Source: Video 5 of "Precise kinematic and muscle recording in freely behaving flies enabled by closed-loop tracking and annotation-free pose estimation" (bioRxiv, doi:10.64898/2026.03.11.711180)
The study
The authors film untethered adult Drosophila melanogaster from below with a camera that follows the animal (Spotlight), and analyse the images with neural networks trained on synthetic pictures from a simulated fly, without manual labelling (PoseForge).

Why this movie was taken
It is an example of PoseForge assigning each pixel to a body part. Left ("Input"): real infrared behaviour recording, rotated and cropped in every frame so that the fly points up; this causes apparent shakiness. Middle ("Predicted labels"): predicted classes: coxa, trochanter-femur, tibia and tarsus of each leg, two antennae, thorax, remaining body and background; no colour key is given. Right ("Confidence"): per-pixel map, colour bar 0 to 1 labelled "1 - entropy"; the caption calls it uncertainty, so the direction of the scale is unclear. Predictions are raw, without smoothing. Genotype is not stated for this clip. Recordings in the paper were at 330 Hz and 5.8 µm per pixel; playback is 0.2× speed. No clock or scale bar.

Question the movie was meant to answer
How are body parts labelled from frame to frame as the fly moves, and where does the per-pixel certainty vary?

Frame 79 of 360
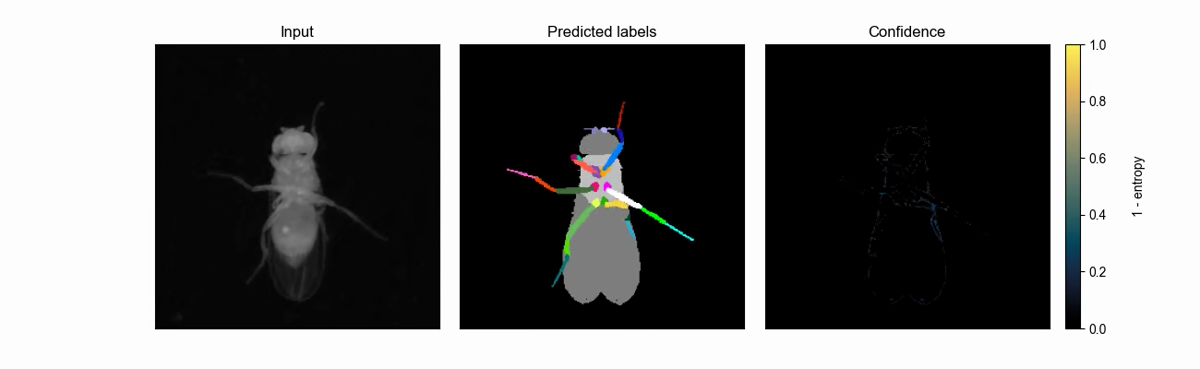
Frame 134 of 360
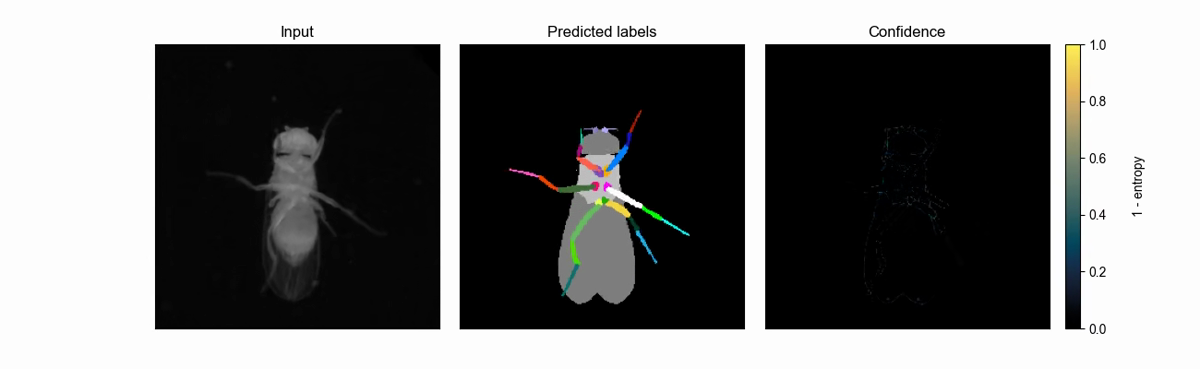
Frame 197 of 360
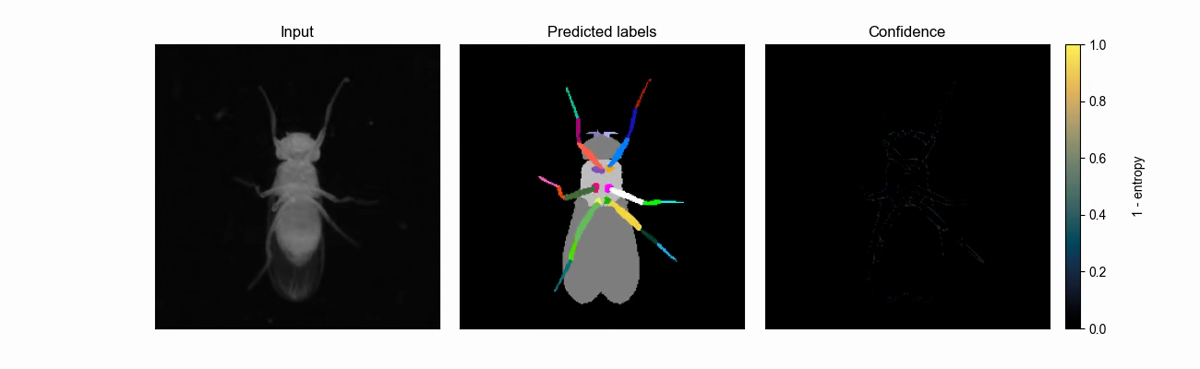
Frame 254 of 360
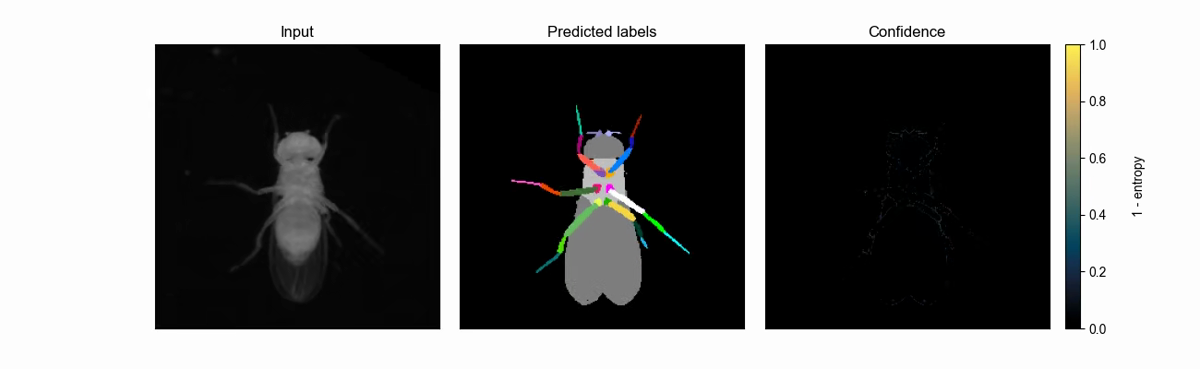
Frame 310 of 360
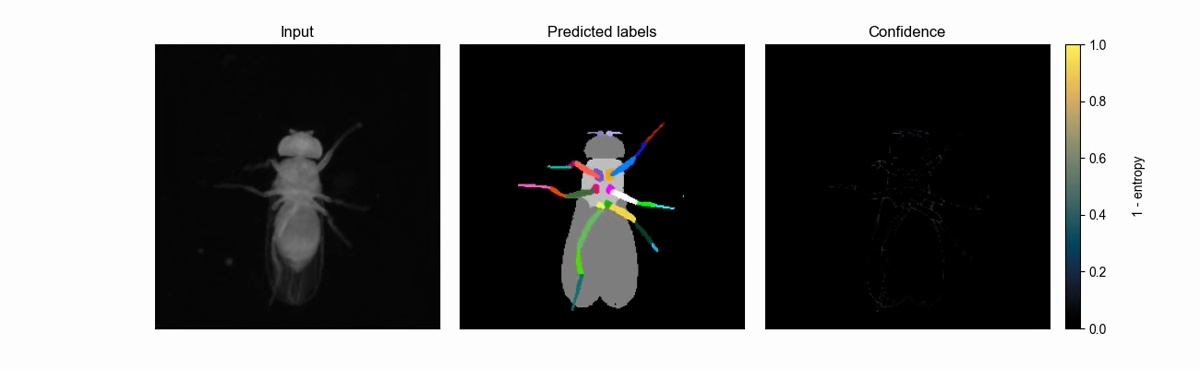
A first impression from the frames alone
Brief retreat inside a sharp turn, with both middle legs folded far forward together. Seen: floor specks move toward the head while planted feet creep forward; at 165 both middle tibiae point forward together, unlike the left-right alternation before. The kymograph shows the sampled middle leg rising steadily, peaking near 168-173, then dropping. Established: descending neurons can command backward walking. Inference: a backing command could be layered on a turn, or the body could be pulled back over planted feet and followed by corrective steps. The breakdown of middle-leg alternation is the unusual part, because it separates passive backward drift from a true reversed stepping rhythm.

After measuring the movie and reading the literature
Turning fly pulls back over mostly planted feet
In the middle of a sharp turn this fruit fly slid its body straight back by about half a millimetre while most of its feet stayed fixed to the floor, so both middle legs came to point forward together without a full backward step cycle being seen.

A walking fly normally alternates its two middle legs. The first reader saw this fail during a sharp turn, with an apparent retreat. First, what speaks against a strong claim: only 2 of 5 sharp turns in this clip contain a retreat, the middle legs do not step in synchrony, and cause and neural drive cannot be tested in a film.

The retreat itself is real. One rigid motion was fitted per frame pair to floor specks and foot tips. In frames 1-147 only 4 of 147 pairs are backward. From 159 to 167 all 9 of 9 are, totalling 0.56 mm. Specks alone give 15.8 px backward from 159 to 163 with residuals of half a pixel. The body rotates 35 degrees before, about none over 159-165, and 21 degrees after. Pivoting and crop shift are excluded as the sole account.

The posture is real too, in the raw infrared panel. In arena coordinates one middle foot is planted from 153. The other swings forward, lands at about 160 and stays. The body then slides back over both, which carries them forward relative to the thorax. Not all legs are passive: one hind foot steps headward and one front foot moves rearward. Nine frames against a step period of 13 show no complete reversed cycle, though one cut short is possible.

Video 6, a different window, shows 0.31 mm of backing followed by 43 degrees of turning. There 4 of 6 feet stay fixed, and one middle leg steps meanwhile. In Video 1, 10 backward runs occur in ten seconds, 6 of 10 near a large turn and 4 of 10 not; one is beside a wall. Retreats are thus ordinary in these recordings. Video 1 used the body centroid, so rotation may contaminate some runs.

The source paper does not describe backing. Fig. 3b shows the Video 6 event as a cusp, with unsigned and smoothed speed; Fig. 2 and Extended Data Fig. 3 do not show it. The nearest known work defines Drosophila pivots as rotation while slowing or reversing forward movement (PMC12778575). Moonwalker-driven walking consists of repeated reversed steps (PMC7710706).

This is therefore a well-resolved case of a known kind of manoeuvre. Possibly new is only a pause of rotation while the body retreats, seen in 2 of 3 retreats of Videos 5 and 6. Scoring signed speed and foot contact in the full recordings would settle it. Limits: few specks at 167-168, an inferred frame rate, and unstated genotype.

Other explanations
1) Pivot or crop shift only (about 3%): against it, specks and feet on both sides move headward together with near-zero rotation, residual up to 0.5 px on 3 specks. 2) True backward walking, perhaps begun and cut short (about 15%): for it, rearward motion of a front foot, possible rearward re-placement after 167, and longer backing in Video 1 (up to 11 samples, about 0.2 s, near a wall), where steps were not scored; against it, planted middle feet, a headward hind step, and 9 frames against a step period of 13. 3) Reaction to an obstacle or unseen stimulus (about 2% as sole account of the motion; as a trigger it cannot be tested): no wall in the crop here, but one Video 1 retreat is beside a wall. 4) Label error: rejected for the posture, which is visible in the raw panel; true for tip labels at about 169-172.

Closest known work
Nearest: PMC12778575 (opened by passages) defines a 'pivot' as rotation while slowing or reversing forward movement, giving tight kinks in the path. Same: reversal within a turn. Differs: the passages read do not describe planted feet, in-phase middle legs, or a retreat with rotation paused. PMC7710706 (opened by passages): MDN-driven backward walking, stance forward and swing backward, hindlegs dominant. Same: stance legs move forward relative to a backing body. Differs: repeated reversed steps under stimulation. PMC11446846 (opened by passages): halting by walk-OFF or brake; planted feet are alike, but arrest rather than a backward shift. PMC4205811 (abstract only): walking saccades separating rotation from translation. Left as new: only the foot-contact detail and the order of events in 2 episodes.

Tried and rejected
Finding this event in Video 6 at full rate: no diagonal match, so another window. Synchronous middle-leg rhythm: rejected. Image-left middle tip labels with jumps of 60-97 px (151, 158, 167-168 and later): discarded, raw frames used. Specks that jumped or were lost after 166: not used. Short Video 6 runs at 0-0.024 s and 1.33-1.35 s: not counted as repeats. A rule that sharp turns contain a retreat: rejected by counts. 'All feet planted' in Video 6: rejected, 4 of 6.

